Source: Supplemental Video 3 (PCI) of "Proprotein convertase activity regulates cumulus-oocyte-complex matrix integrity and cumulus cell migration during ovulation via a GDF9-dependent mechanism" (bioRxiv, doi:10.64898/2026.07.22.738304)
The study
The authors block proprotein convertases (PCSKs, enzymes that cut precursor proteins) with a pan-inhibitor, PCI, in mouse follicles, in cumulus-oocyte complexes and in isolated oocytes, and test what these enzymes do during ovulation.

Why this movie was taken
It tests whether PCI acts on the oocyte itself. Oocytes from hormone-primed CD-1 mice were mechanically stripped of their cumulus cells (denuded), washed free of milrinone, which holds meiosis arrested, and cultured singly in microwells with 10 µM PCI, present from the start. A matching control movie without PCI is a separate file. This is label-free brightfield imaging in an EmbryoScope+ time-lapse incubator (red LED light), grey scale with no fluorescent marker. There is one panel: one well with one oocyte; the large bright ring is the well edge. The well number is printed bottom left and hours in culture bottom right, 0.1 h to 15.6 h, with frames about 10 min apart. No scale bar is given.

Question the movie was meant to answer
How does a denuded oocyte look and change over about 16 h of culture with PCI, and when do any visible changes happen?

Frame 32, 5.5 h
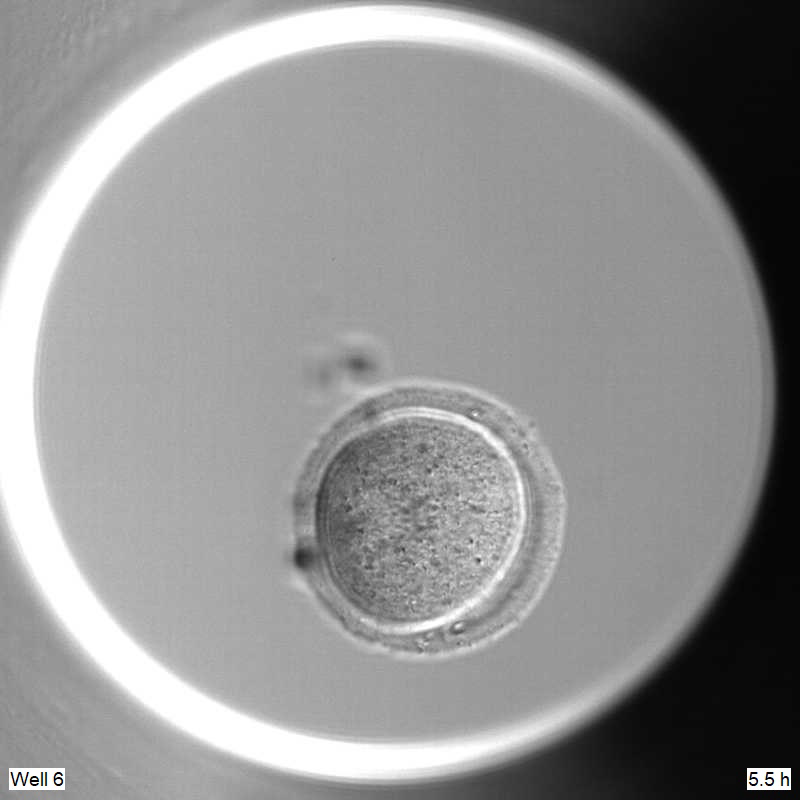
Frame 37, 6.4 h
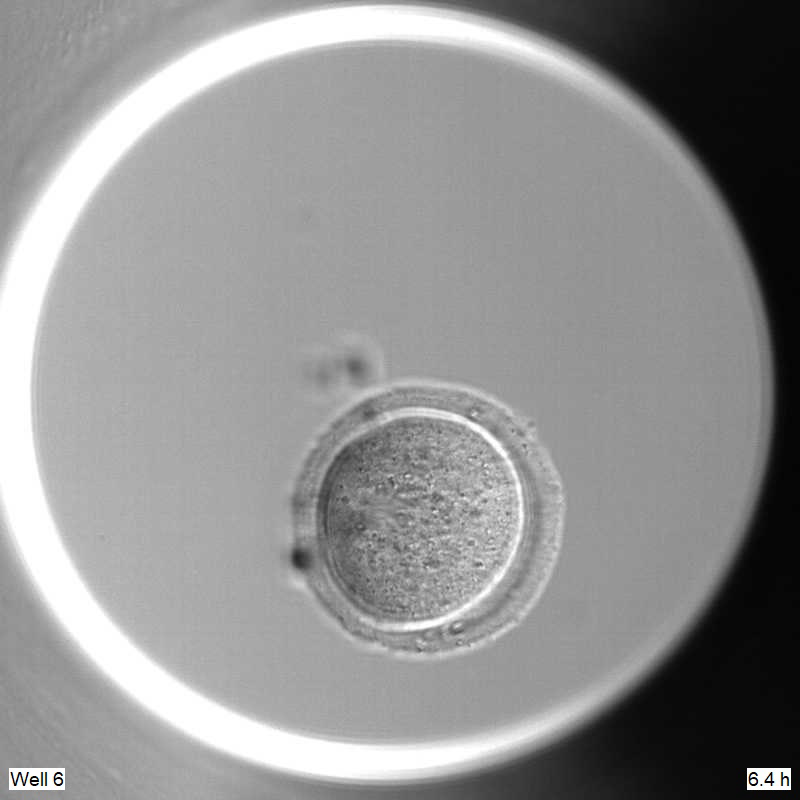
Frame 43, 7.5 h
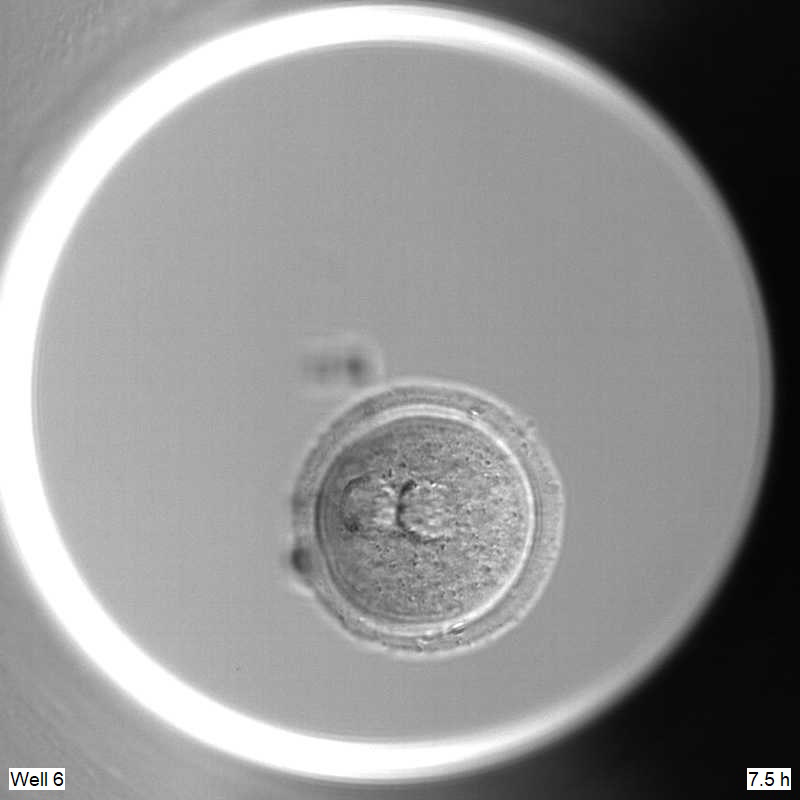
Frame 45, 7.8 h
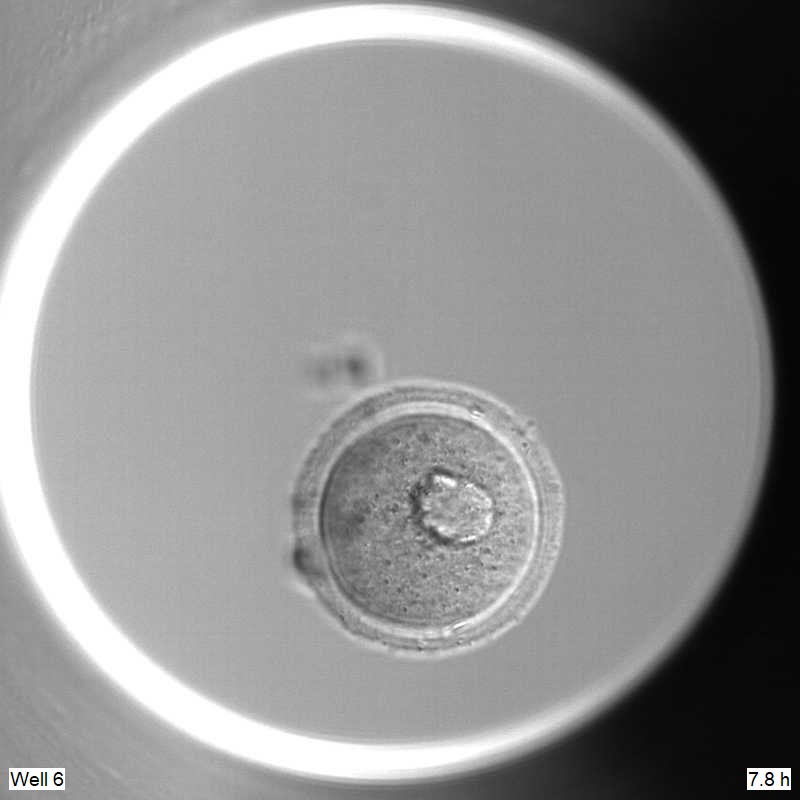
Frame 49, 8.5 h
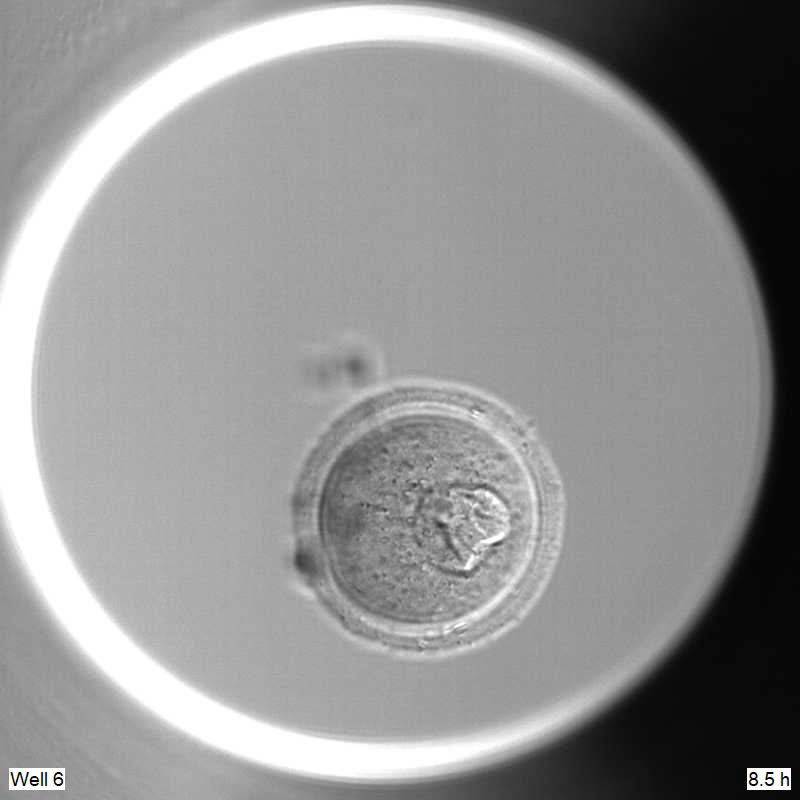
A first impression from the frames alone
Two lobes become one body: possible symmetry breaking of a spindle lying parallel to the cortex. At 7.5 h two granule-poor lobes lie side by side along about the same axis as the faint streaks of 6.2 to 6.4 h. By 7.8 h the lobe nearer the residue is gone and the one on the far side has become the polar body. If the streaks mark the spindle, its axis lay in the image plane although the division site faces the viewer or the dish, so the spindle was roughly parallel to the cortex. In meiosis II of mouse oocytes, both chromatid sets of a parallel spindle can raise a bulge before rotation lets one win. A similar contest in meiosis I is a guess here. The notes report that the untreated oocyte also forms two lobes, so PCI is not needed to explain it. The waist could instead be the cleavage furrow.

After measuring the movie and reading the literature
Two bulges become one polar body
As a mouse egg cell throws out its first polar body, its surface briefly shows two neighbouring bulges and within 10 to 20 minutes only one body is left; this was seen in both egg cells that could be checked, one with the drug and one without, and it looks like a stage already described for the second meiotic division.

The decisive test cannot be run here: nothing marks chromosomes, spindle or membrane, and only one focal plane every 10 minutes is given. What can be said concerns shape, in two oocytes.

During the first meiotic division a mouse oocyte discards half its homologous chromosomes in a small polar body. In 2 of 2 testable oocytes, one with PCI and one without, two surface lobes appear briefly and one body remains. In the PCI oocyte, frames 43 and 44 carry two outlined lobes side by side and frame 45 one body, on the right. Contrast at the left lobe rises from about 8 to 13 and returns to 7 while reference areas stay flat. The waist drifts from x 399 to 416 and becomes the polar-body edge.

In the untreated oocyte the lobes are seen in profile. Its upper contour has two peaks and a cleft in frame 43; in frame 44 the right peak has dropped to the oocyte contour and the left stands where it was. PCI is thus not needed, though one oocyte per arm says nothing about rates.

Several measurements go against a retracted bulge. Summed lobe areas roughly equal the final body. The surviving control lobe also fills out, and a bright line under both lobes could mean both already belonged to the polar body. The first reader's link to earlier streaks fails: 92% of patches in the PCI oocyte and 85% in the control are near-horizontal. The proposed refutation, that the waist is the cleavage furrow, does not separate the ideas, because in meiosis II the furrow between two protrusions becomes the polar-body base.

The source paper times extrusion and shows stills at 8.1 h (Supplemental Figure 3); text and Figure 1 add nothing on this stage. In meiosis II the sequence is established: two protrusions over a parallel spindle, rotation, collapse of one (PMC8448345). In meiosis I, PMC6168559 reports mostly perpendicular spindles, untreated oblique ones in which one pole anchors and protrudes, and cites an earlier claim of parallel spindles that rotate. I found no meiosis I account of two bulges with one lost, in the open papers searched.

My judgement: two bulges over an oblique or parallel anaphase I spindle, one withdrawn, about 0.40; oblique view of ordinary cytokinesis 0.30; a lobulated polar body rounding up 0.25. This would be a new case of a known kind. The unused focal planes of the recordings, or labelled chromosomes at one-minute intervals, could decide.

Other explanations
1. Oblique ordinary cytokinesis (about 0.30): right lobe is the nascent polar body, left lobe is oocyte-side spindle region, waist is the cleavage furrow. For: waist continues into the polar-body edge. Against: the left lobe has its own curved outline, and in the control both lobes lie outside the oocyte contour. The waist being the furrow does not refute the two-bulge reading, since in meiosis II the furrow between the protrusions becomes the polar-body base. 
2. One lobulated or blebbing polar body that rounds up or fuses (about 0.25). For: area sums, the line beneath both control lobes, later wrinkling (frames 46-47; control frames 44-49) and the control body spreading right again in frames 45-46. Against: in PCI the body would have to move about 20 um sideways while the waist hardly moves; in the control one peak vanishes while the other stays. 
3. PCI effect (below 0.03): control does it too, though one oocyte per arm cannot compare rates. 
4. Focus or frame artefact (below 0.02): outlines persist over two frames with one-sided loss.

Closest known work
Nearest in shape: PMC8448345 (opened, passages read): activated MII mouse oocytes, parallel spindle, furrow between two protrusions, rotation, collapse of the protrusion over the retained set, also in brightfield. Differs: meiosis II, labelled. 
Nearest in stage: PMC6168559 (opened, passages read): meiosis I in denuded mouse oocytes; cites an earlier claim of protrusion over a parallel MI spindle that then rotates (that primary paper not opened); in untreated non-perpendicular spindles one pole anchors and protrudes to give asymmetric division (n = 13). The passages read do not describe two MI bulges with one lost. 
PMC3179692 (opened, passages): meiosis II protrusion and unilateral furrow. PMC3690527 (opened, passages): Cdc42 on two meiosis II protrusions, one in meiosis I. PMC9562117 (opened, one passage): EmbryoScope morphokinetics, no two-lobe stage found. PMC10239409 and PMC7341875: word search only, no match. 
Left as new: only the brightfield shape sequence in meiosis I, in 2 of 2 oocytes.

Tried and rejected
Streak orientation as a spindle marker: rejected, horizontal grain in 92% (PCI) and 85% (control) of patches. Granularity map for a spindle-shaped clear zone before 7.5 h: none distinct at the later lobe site, though the map was not checked against a known spindle, so this is not evidence of absence. Area conservation: does not separate fusion from retraction. Control profile contour: favours loss of one lobe but not decisive. Contrast boxes in the control: right box 15.3, 23.2, 8.1 in frames 42-44, but 12-23 again in 45-49. IVF and COC movies: not testable. PCI as necessary cause: rejected by the control.

